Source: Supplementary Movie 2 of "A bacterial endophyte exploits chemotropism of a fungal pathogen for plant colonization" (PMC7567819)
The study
The authors work with Rahnella aquatilis strain Ra36, a bacterium first isolated from chickpea roots, and the fungal pathogen Fusarium oxysporum f. sp. lycopersici. They ask how the two interact with each other and with tomato roots, using tagged strains, mutants, infection tests and microscopy.

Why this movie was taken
It is part of the description of Ra36 on and in tomato roots. Ra36 cells expressing a red fluorescent protein (RFP), shown in false-colour white, are filmed under fluorescence optics; the field is described as root xylem of a tomato seedling. Epifluorescence microscope, 40X objective. For root microscopy in general, seedling roots were dipped in a bacterial suspension and imaged two and four days later; the age for this movie is not stated, nor whether the fungus was also added. Single panel, 190 frames; the printed clock runs from 0 to 8.175 s, about 0.04 s per frame. Scale bar 20 µm.

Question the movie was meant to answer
Where is the bacterial fluorescence in this part of the root, and what, if anything, does it do over a few seconds?

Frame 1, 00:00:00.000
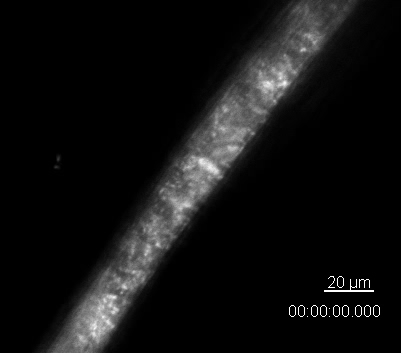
Xylem vessels are the root's water pipes: dead, hollow cells joined end to end, with lignified walls and pits, through which transpiration normally pulls water to the shoot. They are also where F. oxysporum f. sp. lycopersici spreads to cause wilt, so a bacterium living there would share the pathogen's route. Rahnella is a Gram-negative rod a few micrometres long that in culture swims with flagella. RFP reports where Ra36 cells are; movement over the next seconds should help separate swimming cells from attached ones and from cells carried by fluid.

At time zero the RFP-channel signal is confined almost entirely to one strand, with a bright core about 15 µm wide and a fainter glow that widens it to 22–25 µm. That suits one vessel: tomato root vessels range from 200 to 1,600 µm² in cross-section, about 16–45 µm across if round (PMC11163092). Within it, micrometre-scale specks and short streaks lie over a diffuse glow, as expected if many Ra36 cells are packed at several depths, since epifluorescence adds out-of-focus light. They are unevenly spread, with denser patches along the strand. A bright bar about 10 µm long crosses partway and could be bacteria gathered at an end wall or wall thickening. It could also be the wall itself, although lignin fluoresces mainly blue and green (PMC7288016). Two faint specks outside may be stray bacteria. One frame cannot show whether any cell is moving, or prove that the cells are inside the lumen rather than on its surface.

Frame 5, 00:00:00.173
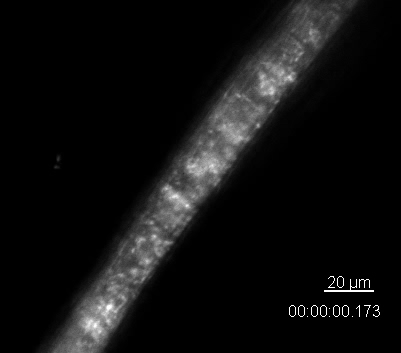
The Ra36 cells inside the strand are moving, and most likely swimming. Their fine pattern rearranges within about 0.04 s and is largely redrawn by 0.17 s, while the strand's edges and the two outside specks stay put, so the root itself has not shifted. Brownian motion would carry a bacterium only about half a micrometre in this time, whereas flagellar swimming at a typical 20–30 µm/s would carry it several.

Steady sap flow explains this poorly: the larger dense patches remain within a few micrometres of where they were, with no shared drift along the strand. The cells instead seem to mill about in a crowd, perhaps dragging neighbours through the fluid. Motion confined between the strand's fixed borders supports bacteria enclosed in a lumen, without proving it.

The bright crossbar breaks up within one frame interval, so it was not a wall or lignin but probably a brief cluster of cells; another sharpens farther along from an existing patch.

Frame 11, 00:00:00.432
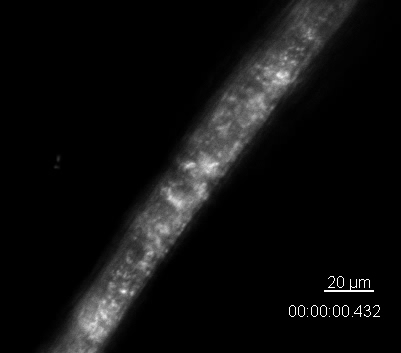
The crowded Ra36 cells keep reshaping their denser patches over about a quarter of a second, while the specks within them rearrange from frame to frame. The newer crossbar spreads into a broad patch, then bends into a bowl around a darker pocket. Its arm beside one side of the strand reaches several micrometres along it, a pace of about 20–35 µm/s, which bacterial swimming could produce.

The neighbouring patch narrows but stays about 15 µm away, so one stream is not carrying everything along. Motions toward the two ends of the strand are about equally common, and cells 6 µm or more apart show no shared direction. The patches are therefore probably chance gatherings of cells that swim separately. Very dense Bacillus suspensions do form collective vortices, but these are typically 40–50 µm wide, and in wells less than about 85 µm across the cells moved individually and at random (PMC11929451). Cells tilting or changing depth could also alter brightness, so the pocket need not be empty.

From about 0.3 s one compact bright spot beside one side of the strand holds its place, unlike its surroundings. The two outside specks also remain still, as expected of attached or non-motile cells, although debris is possible.

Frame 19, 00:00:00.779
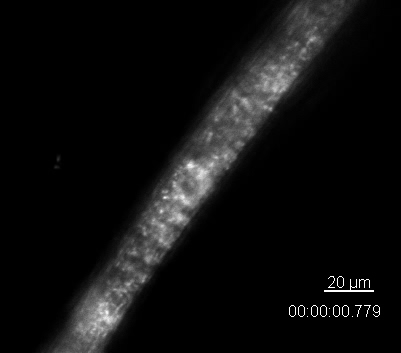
The Ra36 crowd keeps remaking its local structure without travelling along the strand, as many cells swimming both ways would do. The bowl-shaped patch loosens by about 0.56 s, the neighbouring patch briefly sharpens into a bar at 0.61 s and breaks up, and by 0.78 s bacteria form a ring around a dim pocket 6–7 µm wide. The two patches that were separate are now joined through this ring.

The pocket lies close to the one seen at 0.43 s, but became indistinct around 0.65 s. The specks around it share no measurable circulation from 0.69 to 0.82 s, so the ring is probably a momentary arrangement of passing cells rather than a swirl. The steady bright spot beside one side of the strand forms part of its rim, so the ring is not made of moving cells alone. Cells leaving focus or a hidden obstruction remain possible.

In transpiring plants, sap often moves at hundreds of micrometres per second or more, enough to sweep these patches far along or out of view. If this is a vessel lumen, its fluid is probably nearly stagnant here, perhaps because the root is mounted for microscopy.

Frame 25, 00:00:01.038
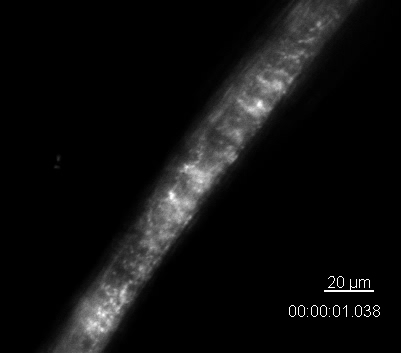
The Ra36 crowd dissolves one local arrangement and builds another farther along the strand, so this restless rearrangement is not tied to one spot. Bacteria fill the dim pocket within about 0.09 s, at roughly 35 µm/s if they closed in from its rim, a fast but possible swimming speed. This makes a fixed obstruction unlikely, though cells entering from another depth could also fill it. The former ring then resolves again into two dense patches.

About 35 µm away, a diffuse population condenses from about 0.91 s, and by 1.04 s it forms curved bands about 11 µm apart, lying across the strand. Such bands might suggest xylem wall thickenings, but they appear too quickly to be wall, so they are probably passing cells that happen to bunch or line up. Meanwhile a thinner stretch toward the far end has become clearer: from about 0.9 s its RFP signal is little more than half that of the crowds on either side. The older patches stay near their places, so this is still local mixing, without net transport along the vessel.

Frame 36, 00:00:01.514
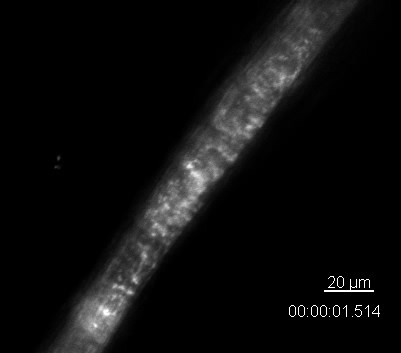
The Ra36 crowd is still rearranging in place, but some bacteria appear to be anchored within it. The curved bands disperse by about 1.13 s, which supports a passing arrangement of cells. Near their former site, a straighter band and a bowl form by 1.30 s and are gone by 1.43 s. By 1.51 s cells there outline a broad U, while in the thin zone toward the far end they form chains around dimmer gaps. Independent swimmers could gather and part this way. The two outside specks sharpen after about 1.4 s, so the focal plane shifted slightly and may have brought some of these late cells into view.

In contrast, the bright spot beside one side of the strand holds position within roughly 1–2 µm, as it has since about 0.3 s. Attached Ra36 or cells trapped against the wall would explain this; it might sit on the rim where two vessel elements join, but that is a guess, and autofluorescent wall could contribute. A second small cluster, about 16–18 µm away near the other side, also recurs in place but is harder to separate from passing cells. A fixed point beside rapidly changing cells suggests that lodged and motile bacteria share this space, still without net transport along it.

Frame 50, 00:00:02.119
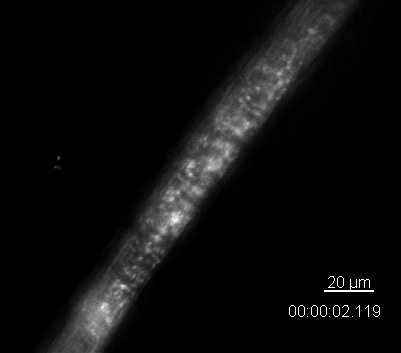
The Ra36 population keeps mixing locally, and its arrangements last only a few tenths of a second. The broad U breaks up by about 1.73 s. In the main crowd, bacteria line up in short bands across the strand at 1.82 s, form a faint ring roughly 13 µm wide by 1.90 s, and have redistributed by 2.03 s. As with the earlier, smaller ring, its cells show no consistent circulation, so it need not be a swirl. A dense knot of cells then brightens near its former place.

The small cluster beside one side of the strand stays put throughout, strengthening the case for lodged bacteria or autofluorescent wall. Its partner opposite cannot be told apart from passing cells.

Farther along, a thinner population still separates two dense ones. Its specks rearrange too, and by 2.12 s they partly fill the gap, probably from neighbouring crowds or other depths. The population still shows no shared drift along the strand.

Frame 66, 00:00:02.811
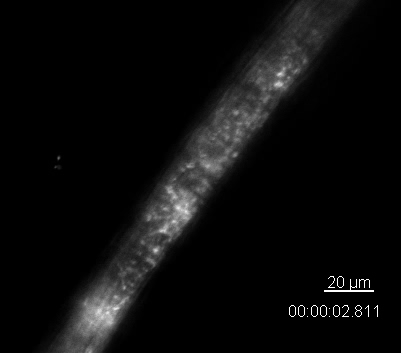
The Ra36 population is showing two time scales: bacteria rearrange locally within about a tenth of a second, while broad differences in crowding last much longer. The dense knot peaks near 2.25 s, then loosens into separate specks by 2.34 s; another dense patch gathers about 5 µm away by 2.68–2.81 s. Individual cells can sometimes be followed: near one side of the strand, a speck moves about 8 µm toward the far end between 2.21 and 2.51 s, at roughly 24 µm/s, while its neighbours do not move with it. Dim pockets roughly 7–10 µm across then lie on either side of the new patch, as cells crossing in both directions could leave by chance. Yet the thin population farther along still separates two crowds, so mixing has not evened out density over tens of micrometres. Frequent turns or uneven vessel geometry might explain that.

The small cluster beside one side of the strand still holds its place, and a changing patch across from it also recurs within a few micrometres. Passing cells may collect against something fixed there, but no wall is resolved. Beyond it the bacteria become more evenly spread, still without shared drift.

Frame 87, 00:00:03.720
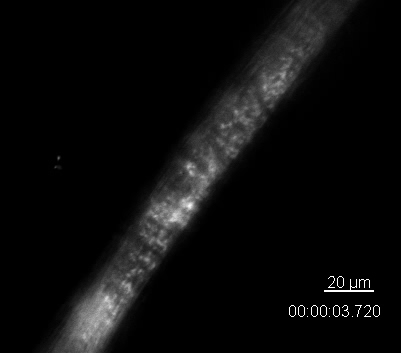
The Ra36 crowd is breaking into blocks separated by narrow lanes. Bacteria farther along, fairly even at 2.81 s, line up in short bands across the strand around 3.29–3.42 s, then regroup. By 3.72 s cell-rich zones are again separated by dim gaps. Their spacing in this one frame resembles the strand's width, but it is not a repeating distance along the strand, so there is no sign that the vessel's width sets a pattern. Cells in neighbouring zones also share no direction of motion, as expected if each swims on its own.

The dense patch tightens around 3.11–3.29 s, then spreads across the strand as the pocket beside it widens to about 10 µm. The small cluster at the pocket's edge stays within about 2 µm despite this activity, as lodged cells or wall would. In the crowd at the far end, sharp specks give way to a smooth glow after about 3.4 s, probably because bacteria leave the focal plane. The population still shows no shared drift along the strand.

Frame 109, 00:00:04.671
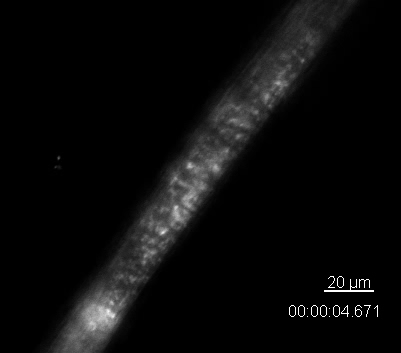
The blocks of Ra36 were only a passing arrangement, and the crowd has mixed across the lanes between them. By 4.02 s the bacteria form a more continuous, speckled band, and the dense patch has split into knots and spread along the strand, partly filling the pocket beside it. One bright cell shows how: between 4.20 and 4.41 s it runs 8–9 µm through the main crowd, obliquely along the strand and away from the thin zone, at about 40 µm/s. Its straight path past neighbours that do not follow fits a swimmer moving under its own power, not a cell carried by a stream. By 4.37 s a compact block about 25 µm long stands out again between dim lanes, then loosens by 4.50 s.

The small cluster beside one side of the strand holds its place through all of this. The thin zone toward the far end also persists, though its specks keep changing. In the crowd beyond it, the glow contracts into a rounder patch with some sharp specks, probably as cells gather or return to focus. There is no shared drift that would suggest sap flow.

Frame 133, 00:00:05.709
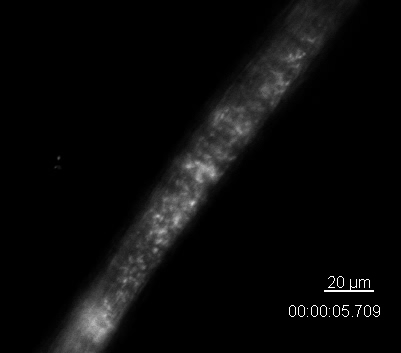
The Ra36 cells form patterns along the vessel's axis as well as across it, and these break up as quickly as before. At 4.84 s, bacteria in the dense crowd form a streak roughly 20 µm long, parallel to the strand. By 5.02 s a ring about 10 µm wide occupies part of that region, and by 5.19 s it has dissolved into evenly scattered specks. A jet curling into a swirl would look similar, but the ring's cells show no consistent circulation, so separate swimmers regrouping explain it better. The crowd then tightens into a knot by 5.36 s and breaks up again.

The thin zone toward the far end empties further around 5.02 s, then is partly refilled by separate, cell-sized specks by 5.71 s, so bacteria exchange between it and its neighbours or other depths. The lodged cluster still holds its place, and at 5.71 s a dense patch about 15 µm long reaches across the strand from it. Such patches form there repeatedly, perhaps because something fixed slows or gathers swimmers. There is still no shared drift.

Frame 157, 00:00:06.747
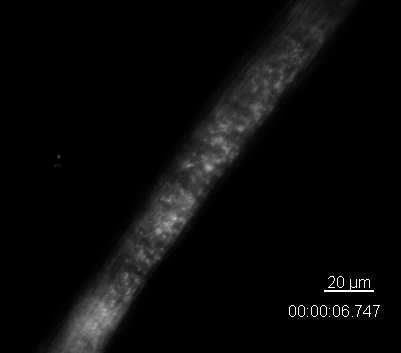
The Ra36 crowd keeps splitting and rejoining, which shows that bacteria can cross the gaps between its dense patches. By 5.88 s a dim lane up to about 10 µm wide separates the main crowd from the patch by the lodged cluster. At 6.23 s a narrow cleft, 2–3 µm wide, also cuts through the main crowd, and it has closed by 6.40 s. Nothing solid in the vessel would vanish that fast, so cells probably parted there and came together again.

Sparser cells at the end of the strand opposite the thin zone make their behaviour plain. From 5.71 to 5.97 s one swims away from the crowd, covering about 8 µm at roughly 35 µm/s, while another only about 5 µm from its path stays within 1–2 µm. No current could carry one and spare the other so close by, so the first is self-propelled and the second is probably attached or pausing.

The wider lane lasts until about 6.40 s, fills with cell-sized specks by 6.57 s, then partly thins again, which rules out a complete barrier there. The cluster itself stays put while the patch across from it breaks up. Toward the far end, the compact glow spreads and loses detail, probably as cells disperse or leave focus. There is still no shared drift.

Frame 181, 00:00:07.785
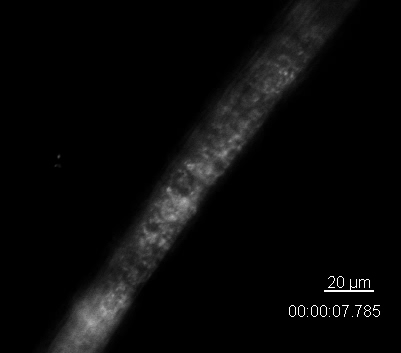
The Ra36 crowd is still mixing, and the space beside the lodged cluster again alternates between bridged and open. At 6.92 s bacteria along the crowd's edge form a shallow bowl, which condenses into a bar about 12 µm long by 7.09 s, with a dim lane beyond it. By 7.27 s the bar has dispersed and cells bridge one side of the lane. The lane reopens by 7.61 s, and at 7.79 s bacteria partly encircle a dim pocket 8–10 µm wide that still contains specks.

Pockets recurring here make it more likely that a fixed feature steers or slows passing swimmers, although the cells around this pocket show no clear circulation. The lodged cluster stays within about 1 µm but varies in brightness, so passing bacteria probably overlap whatever is fixed there; autofluorescent wall remains possible.

Farther along, the thin zone gains specks around 7.44 s, then dims again, so exchange continues without evening out crowding. With no shared drift, individual swimming remains the likeliest way these cells disperse here.

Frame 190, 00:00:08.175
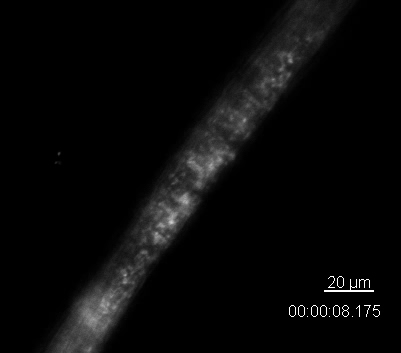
The Ra36 crowd ends the movie as it began, actively moving in place, and a few cells now span the long-lived thin zone. At 7.87–7.92 s the main crowd pulls up to a sharp edge there, leaving a dark gap about 8–10 µm wide. Cell-sized specks enter it by 8.05 s and form a chain joining the two crowds by 8.13–8.18 s, a pace that swimming at 20–30 µm/s would allow if cells came from both sides. Cells rising into focus could contribute. The zone is not evened out: its RFP signal is still about half that of the crowds beside it.

Beside the lodged cluster, the ringed pocket darkens, is partly filled by about 8.05 s, then gives way to a lane with specks in it. The whole strand's RFP signal has fallen to about half its starting level, and the steadier outside speck has faded at a similar rate since about 1.7 s, so this is mostly bleaching rather than loss of cells.

Over 8 s, then, Ra36 is densely packed within one vessel-like strand, and its cells swim separately both ways along it, with little sign of sap flow. Without resolved walls or a non-motile control, its location in the lumen and the role of flagella remain inferences.

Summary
Ra36 forms a dense, mostly motile population inside a vessel-like strand, about 15 µm wide at its bright core and 22–25 µm with its glow. The cells' fine pattern rearranges within 0.04 s and is largely redrawn by 0.17 s, too fast for Brownian motion to explain. The cells move in both directions along the strand about equally, typically near 20 µm/s. Single cells can be followed at about 24 µm/s (2.21–2.51 s), 40 µm/s (4.20–4.41 s) and 35 µm/s, the last passing within about 5 µm of a cell that stays still (5.71–5.97 s). Such straight, opposed runs point to self-propelled cells, not a current. Cells 6 µm or more apart share no direction, and the rings at 0.78, 1.90 and 5.02 s show no consistent circulation. These patterns, which last only tenths of a second, are probably chance gatherings of separate swimmers, not jets or swirls. Crowding changes more slowly: a thin zone toward the far end is clear from about 0.9 s, exchanges cells, and is spanned by a chain of cells at 8.13–8.18 s while staying about half as bright as its neighbours. Net drift along the strand is no more than about 2 µm/s, so the fluid there is probably nearly stagnant. RFP signal halves over the film, mostly by bleaching.

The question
The movie answers this largely. From 0 to 8.175 s, nearly all RFP signal lies in one strand of vessel-like width; two faint specks outside keep their spacing and shift only about 2 µm by the end, as attached cells or debris in a slightly moving preparation would. Inside, the signal keeps rearranging without net transport: compare the frames at 0 and 0.173 s, the ring at 0.779 s, and the redistributed crowds at 2.811, 5.709 and 8.175 s. Swimming is well supported by the single-cell runs. This film resolves no wall or pit, so it cannot by itself show that the strand is a xylem lumen. The study's bright-field companion film helps: there the flickering motion is confined to one vessel with regular wall thickenings, and a neighbouring ladder-thickened vessel is almost still. There is no non-motile control.

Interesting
The crowd looks collective but behaves as separate swimmers. In very dense Bacillus suspensions, vortices are typically 40–50 µm wide and motion is random in wells less than about 85 µm across (PMC11929451), so a vessel this narrow may keep Ra36 from swirling. I am fairly confident that no swirls of 10–20 µm dominate, but overlapping depths could hide some. Faster confocal films of vessels of different widths, with a flagellar mutant, would test it.

The thin zone persists for over 7 s although cells enter it. Straight swimming at 20–30 µm/s should even out gaps of this size within a few seconds, so frequent turns, vessel shape, depth or local oxygen and nutrients may maintain it. I am fairly sure it persists, but not why. Fast three-dimensional imaging with wall staining, and bleaching of one segment to follow refilling, would help.

One small cluster holds its place beside one side from about 0.3 s to the end, while pockets recur next to it. It may be attached Ra36, perhaps the start of a biofilm, or autofluorescent wall. Its stability is secure, its identity is not. A lignin stain, spectral imaging and an adhesion mutant would distinguish these.

